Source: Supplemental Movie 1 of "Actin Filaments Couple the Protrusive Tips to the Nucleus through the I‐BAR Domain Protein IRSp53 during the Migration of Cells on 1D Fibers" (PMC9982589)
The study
The authors place U251 human glioblastoma cells on single suspended polystyrene fibres coated with fibronectin, as a simple model of fibrous tissue. They compare wild-type cells with cells in which IRSp53, a protein that links the curved plasma membrane to actin, was knocked out by CRISPR/Cas9.

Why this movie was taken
It belongs to the cell-spreading assay, which follows cells from soon after seeding. Phase images, no fluorescent marker; the methods give a 20× objective and 3 min intervals for spreading. Two panels: top, WT; bottom, IRSp53 KO, one cell in each at the start. Fibres are about 135 or 500 nm in diameter; which is used here is not stated in the caption. Each panel has a clock running from 0000 to 01:32, most likely hours:minutes (units not printed). Scale bars 20 µm.

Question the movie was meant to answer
How do the shape and extent of a cell on a fibre change with time after seeding, and does this differ with and without IRSp53?

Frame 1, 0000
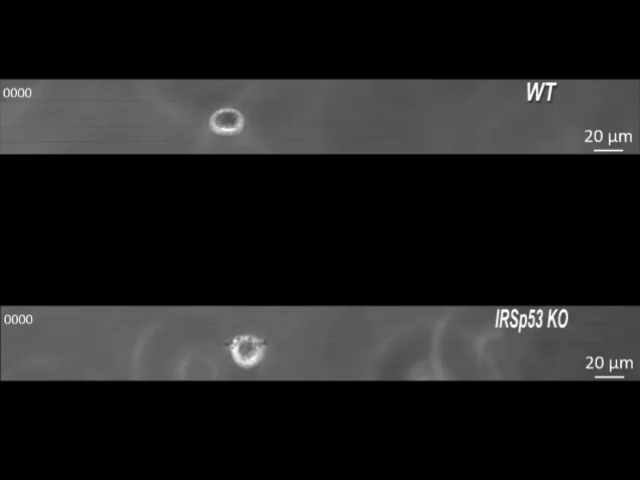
Each glioblastoma cell is newly attached to a suspended fibre and is still a compact, rounded body, so spreading has barely begun. Phase contrast shows this as a bright rim around a thick cell. The WT cell is slightly oval, roughly 24 by 18 µm, with its long axis along the fibre, which is just visible as a thin dark line passing near the cell's lower edge. The KO cell is similar in size but rounder, and short, dark, thin extensions leave both flanks where its fibre crosses the body, about 30 µm tip to tip. Most of the KO body lies to one side of the fibre; the small part on the other side already carries bumps, which could be blebs or folded spare membrane. The two cells may therefore not start at exactly the same stage.

In adherent cells generally, integrins bind fibronectin and link it to actin; polymerising actin pushes the membrane outward, adhesions hold each advance, and myosin II builds tension. A fibre far thinner than the cell confines adhesion to one line, so the membrane must bend around it while extending along it. IRSp53's I-BAR domain binds curved membrane, and its SH3 domain binds actin regulators such as VASP, WAVE2 and Eps8 (PMC3608619). The experiment tests whether losing this link changes how quickly, how far and in what shape a cell spreads. With one cell per genotype, any difference here is only an example.

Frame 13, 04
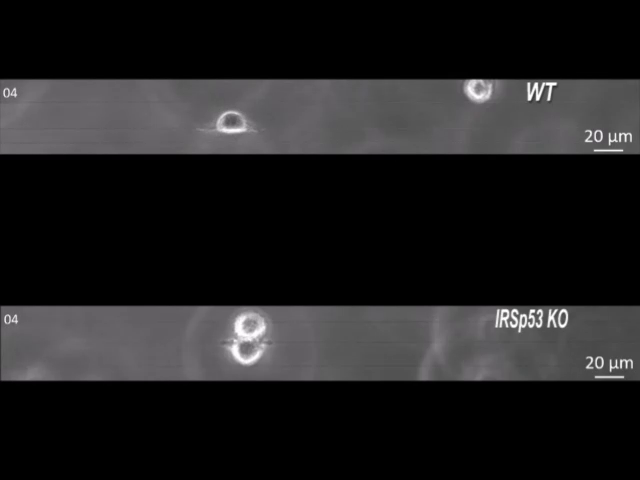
Both cells are now gripping the fibre, and the WT cell has made the larger advance. By 02 it has short, thin protrusions at its base, and by 04 they reach about 45 µm tip to tip, while its body becomes a dome with a flat side against the fibre. This supports the fibre running along the panel. Probably, new integrin-fibronectin contacts let actin push membrane out along the fibre from both ends while cortical tension keeps the body round.

The KO cell's extensions, already present at the start, lengthen only slightly, to roughly 35 µm tip to tip, with its body still hanging to one side. So losing IRSp53 does not prevent the first protrusions, though unequal starting stages make rates hard to compare.

A second round cell is beside the KO cell at 04. It is full-sized, and the original has neither furrowed nor shrunk, so it probably settled from suspension, as did the new WT-panel cell. From now on, contact could affect KO spreading.

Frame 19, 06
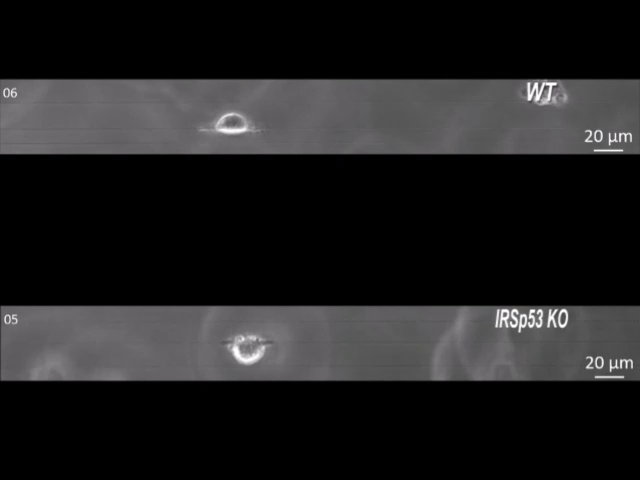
The WT cell is beginning to let its body down onto the fibre: its dome is slightly lower and broader at 06, while its thin protrusions span only a little more than at 04, about 45–50 µm. Probably, adhesions along the fibre are now holding the protrusions while the cortex yields enough for the body to follow, though this change is small.

The KO cell keeps its grip but gains almost no length, with protrusions still about 35 µm tip to tip and its body hanging to one side. The bumps along its edge were there from the start, so the neighbour did not leave them; one is now a distinct rounded vesicle-like bulge a few micrometres across. It could be a bleb, where pressure pushes membrane away from a weakly attached cortex, or a fold of spare membrane; this movie cannot show whether IRSp53 loss matters.

That neighbour is gone, and the original cell has not enlarged, so fusion is unlikely. It probably drifted away without adhering firmly, which fits its arrival from suspension. The contact was therefore brief, and my earlier concern about a lasting influence on KO spreading weakens.

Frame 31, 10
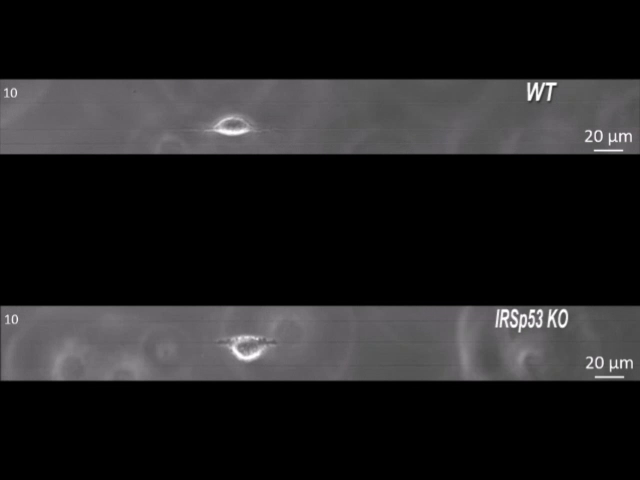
Both cells are now drawing their rounded bodies out along the fibre, with height falling as length grows. This supports the idea that the protrusions were anchored first and the body followed. The WT dome becomes a lens tapering at both ends, about 26 µm long and 13 µm high, from 21 by 14 µm. Its thin extensions push out quickly, from about 50 µm to a little over 60 µm tip to tip, with both ends already advancing by 08, though they fade into the fibre. Probably, adhesions spread outward while the cortex relaxes and spare membrane from the rounded cell unfolds.

The KO cell, almost stalled at 06, now advances too: its protrusions reach about 42 µm and its body sinks from roughly 21 to 17 µm. It is still a deep pouch on one side of the fibre, so IRSp53 loss has not blocked this step here, though the cell appears less flattened than WT. The rounded bulge of 06 is gone by 08 while smaller bumps remain in a row along the fibre. Such quick turnover suits blebs that form and retract, although spare membrane being taken up would look similar.

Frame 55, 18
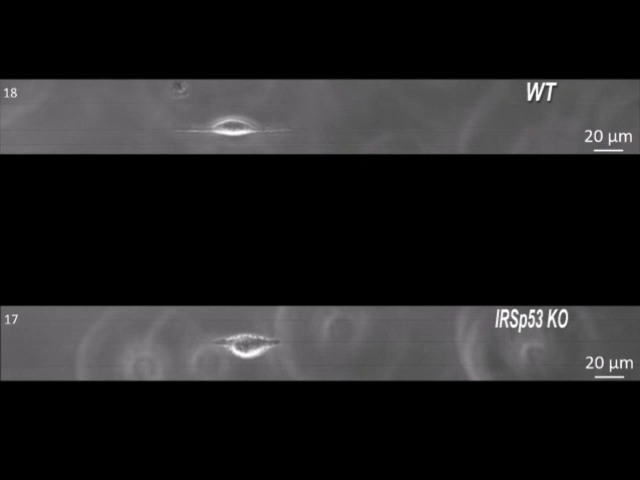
The WT cell is extending protrusions much faster than its body follows. They grow from just over 60 to about 80 µm tip to tip, at nearly the pace of the previous minutes, one end by clock 14 and the other by 16, and then nearly pause. This suggests each end pushes out independently, probably by actin polymerisation on newly formed fibronectin adhesions. Meanwhile the body stretches to a slimmer lens, roughly 32 by 12 µm, probably as the anchored ends pull and the cortex yields.

The KO cell mainly reshapes its body. Its protrusions gain only 2–3 µm, to about 45 µm, and stay short and stout beside the slender WT ones, while the pouch becomes shallower and tapers into them. Its bumpy edge now arches over the other side of the fibre, so membrane is beginning to straddle it while the overall height hardly changes; the bumps may be blebs or folded spare membrane.

Body spreading thus continues without IRSp53 while tip advance lags. Weaker coupling of actin to curved membrane could explain this, but so could cell-to-cell variation.

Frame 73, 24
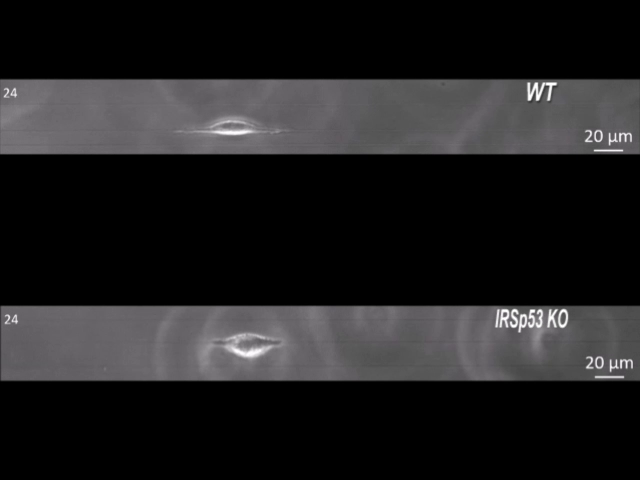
Both cells have almost stopped advancing their tips and are instead redistributing their bodies along the fibre. The WT protrusions hold at about 80 µm tip to tip, so the pause noted at 18 continues without visible retraction. Its body sinks by about 2 µm and its shoulders broaden into the protrusions. Probably, tip adhesions now resist cortical tension while cytoplasm and membrane move outward; protrusion and retrograde actin flow may be balanced, but phase contrast cannot show this.

The KO cell gains at most 1–2 µm, near the measurement limit, but its rounded pouch becomes a smoother spindle whose flanks taper gradually into the short protrusions. Its depth on the two sides of the fibre hardly changes, so nearly two-thirds still hangs on one side. The bumps along its edge become less distinct from about 22, which fits fading blebs or spare membrane being drawn flat. Because WT tips have paused too, this interval does not strengthen the case for a KO-specific slowing of protrusion.

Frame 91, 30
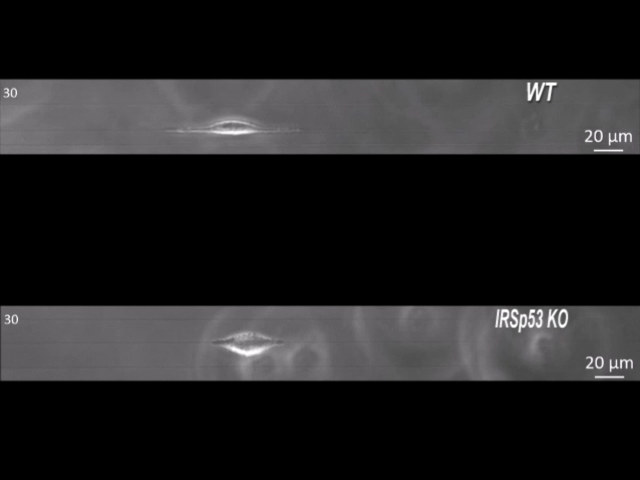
The WT cell ends its pause and pushes out along the fibre again, from about 80 to 90 µm tip to tip, one end leading from clock 26 and the other following mainly by 30. This fits the idea that each end protrudes independently. The body now holds its height and shape, so it has largely finished settling and the new length comes from the protrusions. New adhesions near the tips may have let actin polymerisation outpace retrograde flow again, though neither is visible here.

The KO tips barely move, gaining perhaps 2 µm, so the gap in length widens again; with one cell each, this remains only an example. Its body instead shifts across the fibre: the hanging pouch becomes about 1.5 µm shallower while the opposite side rises by about as much, with no change in total height, so the fibre now runs nearer its middle. Such a matched change could be membrane and cytoplasm flowing over the fibre or the body rolling around it. That arch turns grainy at 30; renewed small blebs or folded membrane are possible, but fibre contrast in this panel changes in the same step, so a small focus shift may also reveal texture already there.

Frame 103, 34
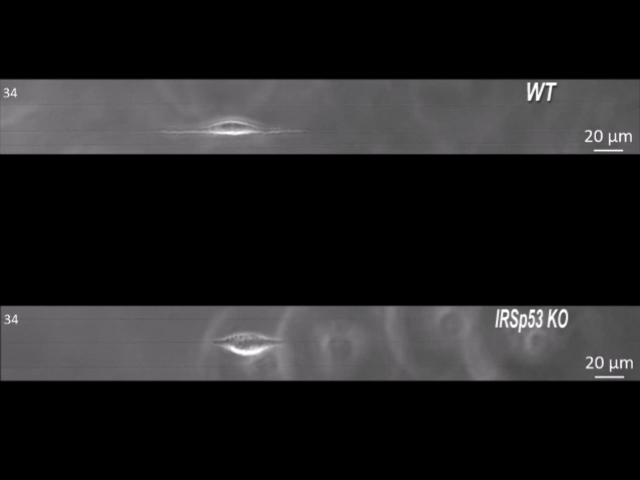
The WT cell makes another burst of tip extension, then stops. Its protrusions grow from about 90 to just over 100 µm tip to tip, with both ends gaining by clock 32 and little further advance by 34. This repeats the burst-and-pause pattern, but the two ends now advance within the same interval, so my idea of independent ends gets no support here. Its body keeps nearly the same lens shape, so the new length comes mainly from the thin protrusions, probably through renewed actin-driven extension and adhesion. A small swelling on one protrusion at 32 could be cytoplasm or spare membrane within it, or a ruffle wrapping the fibre.

The KO tips stay at about 48 µm, so this pair now differs roughly twofold in length. The KO body also rests: neither the hanging side nor the opposite arch changes measurably, and the arch stays grainy. The KO cell is thus close to standing still in this interval, while the WT cell is not; whether this is a pause or a stop cannot be told from these frames.

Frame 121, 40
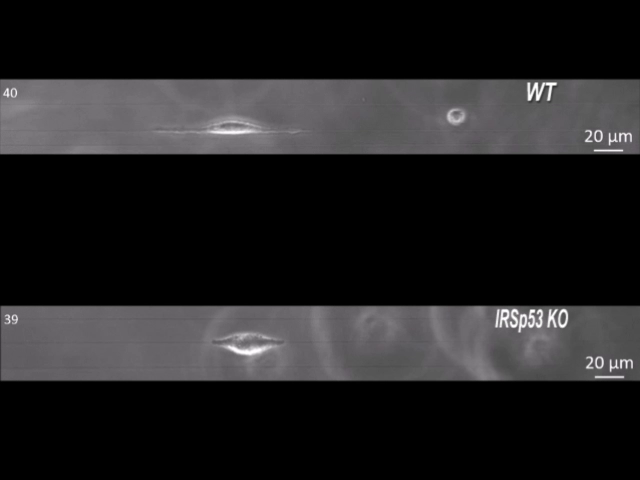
The WT cell is still lengthening, but more slowly and mainly at one end. That protrusion creeps outward through 36, 38 and 40, bringing the tip-to-tip length from just over 100 to about 106 µm, while the opposite tip roughly holds. Such uneven growth again suits ends that protrude independently, a little against my doubt at 34. On the slower protrusion, a small swelling appears near the tip at 36, and one is seen nearer the body at 40. It could be cytoplasm or spare membrane moving within the protrusion, or a small tip broadening that comes and goes. The body keeps its lens shape.

The KO tips gain 1–2 µm at most, to about 50 µm. Its hanging side changes from a rounded pouch to a blunt wedge with hollowed flanks, as if tension between the anchored ends were drawing the flanks in. The opposite arch stays grainy.

A small round cell beside the WT fibre, over 90 µm away, probably drifted in and touches nothing.

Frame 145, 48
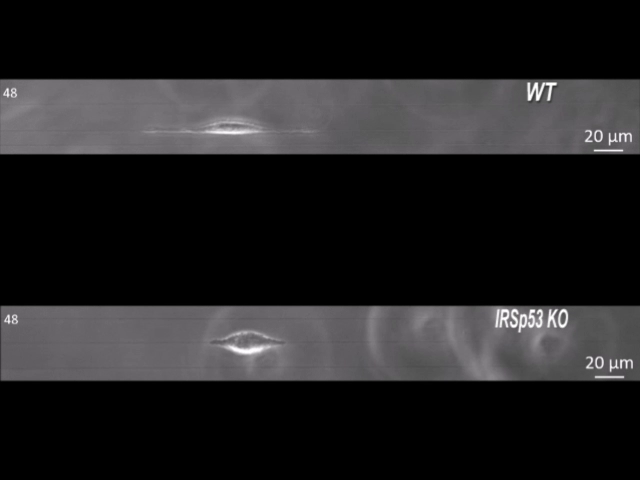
The WT cell makes another burst of extension, now at both ends. The protrusion that lagged to 40 creeps out a few micrometres by about 42–44, close to the measurement error, and the opposite tip makes the larger push, about 6 µm, by 48. Together they reach about 120 µm tip to tip, from 106 µm, though the faint ends blur into the fibre. Probably, new adhesions again let actin polymerisation outpace retrograde flow at each tip; the offset in time permits independent ends but is too small to show that they alternate. The small swelling now sits close to one tip at 44, as local tip broadening or material carried outward would do. The body keeps its lens shape.

The KO tips gain 1–2 µm, within measurement error, but the body still rearranges. Its arch becomes fuller with a continuous, smooth outline from about 44, and its hanging wedge rounds slightly, so the two sides of the fibre now carry almost equal depth at an unchanged total height. The hollowed flanks I read as tension at 40 have softened, which weakens that reading.

The round cell near the WT fibre is gone by 42, fitting a drifting, unattached cell.

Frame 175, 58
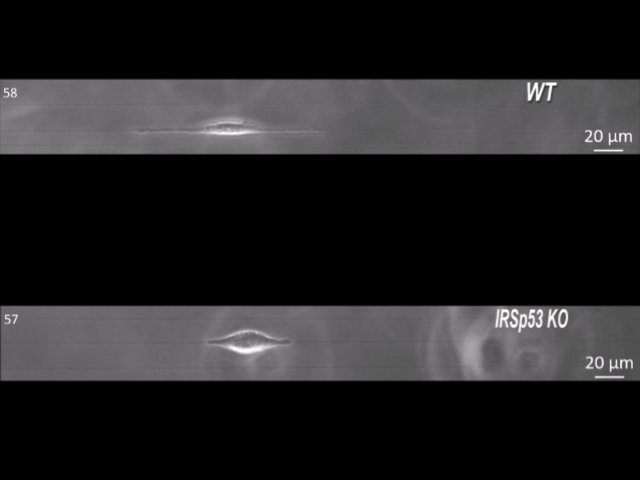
The KO cell finally advances its tips measurably. Its protrusions grow from about 52 to 58 µm tip to tip, the largest gain since clock 10, creeping out a little at both ends by 51 and again by 57. Losing IRSp53 has therefore slowed or delayed extension in this cell at most, not abolished it: the stillness at 34 was a pause. Its body is now a symmetric spindle centred on the fibre, with a smooth arch and flanks hollowing again into the protrusions. That fits tension between two better-anchored ends, so the reading I weakened at 48 regains some support.

The WT cell advances in two steps, from about 120 to just over 130 µm. Both ends gain by about 52, and one pushes out a further 5 µm or so by 56 before both hold to 58, where that tip looks slightly thickened. The body barely changes, so probably actin-driven tip extension still supplies the length. WT remains more than twice as long.

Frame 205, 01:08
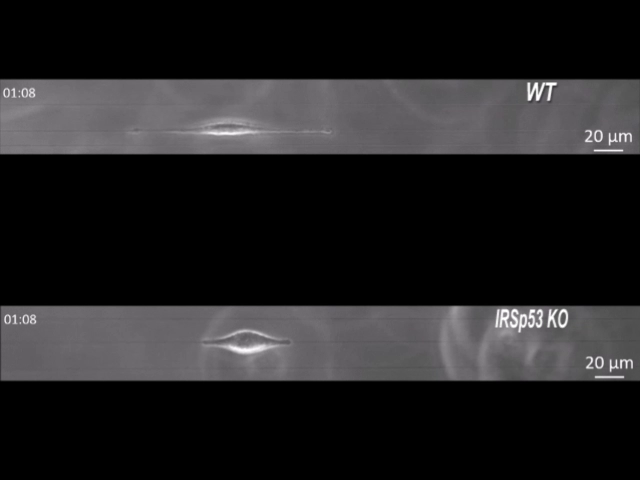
Both cells are still extending, but slowly, and the KO cell now advances at one end only. One KO protrusion creeps out mainly by 01:02 while the other stays put, bringing the tip-to-tip length from about 58 to 62 µm. Ends that protrude independently are therefore not peculiar to the WT cell. The KO body keeps its height, but its flanks narrow more distinctly into stout protrusions. This fits cytoplasm and membrane being held under tension between anchored ends, though tension itself is not visible.

The WT cell lengthens from just over 130 to nearly 140 µm, with one end gaining by about 01:00 and again by 01:08; the other is too faint to time. On that first protrusion a swelling lies roughly 10–15 µm behind the tip at 01:00 and 01:02, whereas at 01:08 both tips carry a small rounded thickening. Material moving outward, local tip broadening, or ruffles that wrap around the fibre could each give this. Leading edges of muscle myoblasts do coil around suspended fibres in this way (PMC10497540), but coiling cannot be resolved here. The WT body keeps its lens shape, and its span remains more than twice the KO cell's.

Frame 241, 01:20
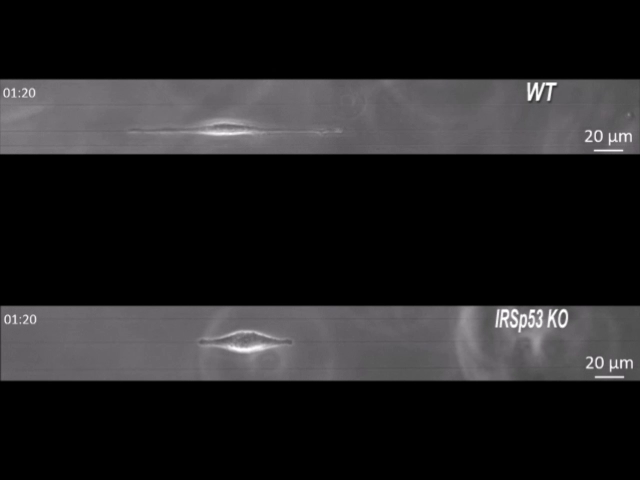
Both cells are still lengthening slowly, each mainly from one end. The WT cell gains from about 140 to 147 µm tip to tip, mostly at one end around 01:14 with slight creep afterwards, while the fainter opposite tip shows no lasting advance. This again suits ends that protrude independently, probably where actin polymerisation and new adhesions locally outpace retrograde flow. On the advancing protrusion, small swellings lie well behind the tip at 01:12, one bulges to one side of the fibre at 01:18, and at 01:20 one is on the other side and another is near the tip. Appearance on alternate sides within minutes would suit a ruffle coiling around the fibre, but separate small sideways protrusions, spare membrane or cytoplasm moving along are also possible.

The KO cell gains about 3 µm, to roughly 65 µm, one tip creeping out while the other holds. Its body sinks slightly and its shoulders spread gently into the stout protrusions, so cytoplasm and membrane are probably still moving outward. Without IRSp53 this cell thus continues to spread, but remains less than half the WT length.

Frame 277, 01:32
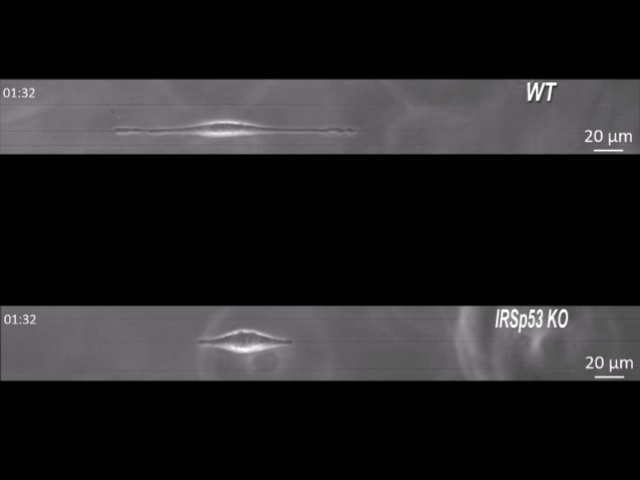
The WT cell makes another large advance, and the lead passes between its ends. The end that was already leading gains 5–6 µm by 01:22, then creeps; the opposite one, stalled at 01:20, pushes out by 01:28 and again to 01:32. Tip-to-tip length rises from about 147 to 166 µm or slightly more, so this cell has not reached a spreading plateau. A rounded thickening sits on the second tip as it advances at 01:28–01:30, perhaps local broadening where new adhesions form or a ruffle wrapping the fibre. The protrusions also look thicker and darker from 01:30, but this happens along their whole length at once as neighbouring fibres sharpen, so it is probably refocusing and not cytoplasm filling them.

The KO tips hold at about 65 µm, while the body's flanks hollow and its middle stays tall. This again fits tension between anchored ends. Losing IRSp53 has not prevented adhesion or a spindle shape here, but the span ends about 2.5-fold shorter. Weaker coupling of membrane curvature to actin could explain this; one cell per genotype cannot establish it.

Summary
A cell on a suspended fibre can adhere only along a narrow curved surface. Known mechanisms suggest that actin pushes membrane along it, integrin–fibronectin adhesions hold each advance, and the rounded body is drawn out as its cortex yields; phase contrast shows only the shape changes. Both cells started as rounded bodies. The WT cell spanned about 45 µm by 04 and a little over 60 µm by 10, when its body had become a lens; the body had largely settled by about 24–30. Thin protrusions then kept lengthening, with pauses, the clearest from 16 to 24, to about 100 µm at 34, just over 130 µm at 58 and 166 µm or slightly more at 01:32. The KO cell, with extensions already visible at 0000, reached about 42 µm by 10, nearly stalled near 48 µm around 34, then crept to about 58 µm at 57 and 65 µm by 01:20. From 10 on its body stayed about 16–17 µm high while moving from one side of the fibre to straddle it almost equally by 48.

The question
Partly answered. Both cells change from round to spindle-shaped. The WT cell gains roughly 120 µm between 04 and 01:32 and is still lengthening; the KO cell gains about 30 µm and ends roughly 2.5-fold shorter, with stouter protrusions and a taller body. Frames 10, 34, 58 (57 in the KO panel) and 01:32 show the widening gap; frame 0000 shows that the KO cell was not behind at the start. The KO cell is thus slower in extension but still able to adhere and polarise. In a companion movie of cells spreading in all directions, apparently on a flat surface, the KO example also starts to spread later and ends smaller, but the difference in width is modest, so the large gap seen here may depend partly on the fibre. One cell per genotype, unequal starting attachment, an early neighbour contact and unknown fibre diameters leave the role of IRSp53 unproven.

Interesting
1. The WT ends sometimes advance one at a time (36–40, 01:14–01:28) and sometimes together (32, 52). Over the whole movie their two-minute steps are weakly positively related (r about 0.3), so there is no sign that one end gains at the other's expense. Each end may control its own actin and adhesions; unsure, because steps are close to the tracking error. Test: track both tips in many cells with labelled actin and paxillin, then locally inhibit one end.

2. Swellings appear and vanish on the WT protrusions within minutes, sometimes on alternate sides of the fibre (32, 36–40, 01:00, 01:18–01:20). They could be ruffles coiling around the fibre, as at leading edges of myoblasts on suspended fibres (PMC10497540), or membrane and cytoplasm in transit; low confidence. The KO edge instead carries bumps from 0000, including a bulge at 06 gone by 08, and looks grainy from 30 to about 42 before a smooth outline from 44. These could be blebs or folded spare membrane, and focus may contribute; a link to IRSp53 is a guess. Test: fast 3D imaging of membrane and actin, with blebbistatin and IRSp53 re-expression.

3. The KO body centres on the fibre while its tips hardly advance (18–48), so body rearrangement and tip extension may be partly separable; conversely the WT tips extend long after its body has settled. Fairly sure of the shape change; since KO height is constant while one side loses what the other gains, rolling around the fibre could explain it as well as flow over it. Test: 3D imaging, fibre-deflection force measurements and I-BAR- or SH3-mutant rescue.

